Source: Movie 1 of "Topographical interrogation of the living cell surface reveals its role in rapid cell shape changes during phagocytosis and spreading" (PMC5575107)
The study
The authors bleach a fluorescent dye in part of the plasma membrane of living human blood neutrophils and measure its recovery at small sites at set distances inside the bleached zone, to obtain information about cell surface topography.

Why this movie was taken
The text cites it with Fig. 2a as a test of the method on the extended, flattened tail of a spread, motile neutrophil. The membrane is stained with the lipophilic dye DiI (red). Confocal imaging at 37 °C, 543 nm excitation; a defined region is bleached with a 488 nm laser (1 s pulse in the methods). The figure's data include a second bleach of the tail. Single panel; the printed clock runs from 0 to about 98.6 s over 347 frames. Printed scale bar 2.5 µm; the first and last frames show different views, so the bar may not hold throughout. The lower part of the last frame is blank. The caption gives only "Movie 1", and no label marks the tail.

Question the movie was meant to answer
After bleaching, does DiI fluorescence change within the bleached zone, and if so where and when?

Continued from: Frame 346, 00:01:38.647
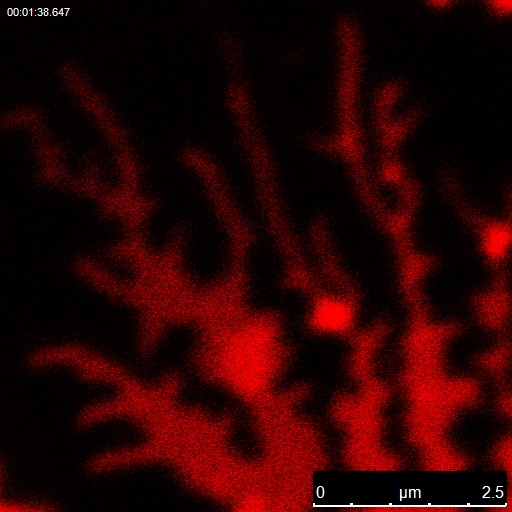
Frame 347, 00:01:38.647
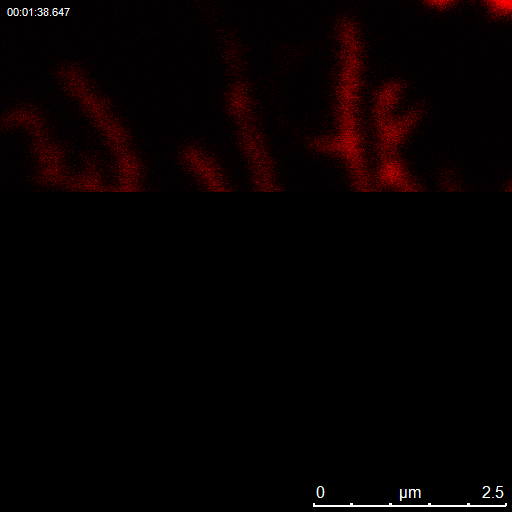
The tail did not visibly change, and its sheet and compact spots were almost certainly not lost or bleached a third time. The recording stops partway through a scan, cutting every strand off along one straight line without the flare or haze that accompanied both bleaches, and the repeated clock reading gives no measurable interval.

The far strands captured before the cutoff keep their positions and forks, with DiI about as bright as before, so they remain anchored and refilled, apart from the still dim curved process. The beads beside the loop and on the long thin strand both persist, as stable small swellings would.

The sheet, rounded patch and basal supply cannot be assessed here. The movie's evidence therefore rests on the two earlier recoveries, which show dye spreading from the body toward the tips but include no wrinkled body membrane for comparison.

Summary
A spread neutrophil leaves a flat, branching tail on the substrate, continuous with its body. DiI diffuses within the plasma membrane, so bleached tail membrane can be refilled only through connected membrane. From about 18.6 s, when the view steadied, the tail's forks and most gaps held their places, probably through adhesions; earlier large shifts were re-aiming, and the 21–24 s dimming was loss of focus.

The first bleach began at 33.46 s and ended near 35.2 s, removing DiI signal from most of the fan. DiI re-entered from the body side by 36.3 s and reached several far tips by 42.6–44.6 s. By 65 s the base had nearly levelled off while far strands were still gaining. A second bleach, from 65.48 to about 66.9 s, reset the tail, and DiI returned with similar order and timing but somewhat less brightly. One curved process, joined only by a thin bridge, barely refilled either time. Compact spots came to outshine membrane closer to the source in both recoveries, probably as folds or blebs. The recording then stopped mid-scan.

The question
Yes, and the movie answers this clearly: DiI fluorescence falls at each bleach and then rises within the bleached zone, nearest the body first and generally at the tips last. The frames from 35.46 to 48.9 s show it first, and those from 67.2 to 81.2 s repeat it; at 68.3 s the basal sheet is refilling while the far strands are dark. Spots, the notched sheet and the curved process depart from a smooth gradient. Dark gaps and fixed forks argue against focus or movement.

The movie answers the topography question only partly. Half-rise times at most sites fit diffusion at roughly 1 µm² per second (about 0.75–2) over flat membrane, but the zone's boundary is unmarked, the scale uncertain, and this movie includes no wrinkled membrane. A review describing this method reports longer diffusion distances on the neutrophil body than a flat surface would give (PMC6471475).

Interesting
1. The tail's compact spots probably gained membrane after the first bleach. The two smaller ones rose about 15–45% above their own pre-bleach signal while most other strands stayed at about 30–80% of theirs. The third, in the sheet, spread toward the body and brightened over the rim of a gap. Whether the laser caused this is uncertain; migrasome-like swelling, known on retraction fibres (PMC9786993), is another possibility. Electron microscopy of the same tail, or comparison with unexposed tails, could test this.

2. The curved process regained only about 7% and then 3% of its DiI, against about half in the strand beside it. A thin bridge that throttles diffusion is the likeliest reason, and I am confident of the shortfall, though a damaged link or change of height is possible. Bleaching other thinly connected processes, with electron microscopy of the links, would test it.

3. The basal sheet stayed dimmer than before bleaching, and dimmer again after the second bleach: about 68% and then 60% of its saturated pre-bleach signal. The body's dye pool may be depleted, or some DiI may be immobile; I am sure of the shortfall, not its cause. Imaging the whole cell through repeated bleaches would separate these.

4. The tail stayed put for about 80 s, during which a typical crawling neutrophil would cover roughly 8–20 µm. I am confident of the stillness, but strong adhesion, weak contraction or a stationary cell could explain it. Tracking the body while blocking integrins or myosin would help.

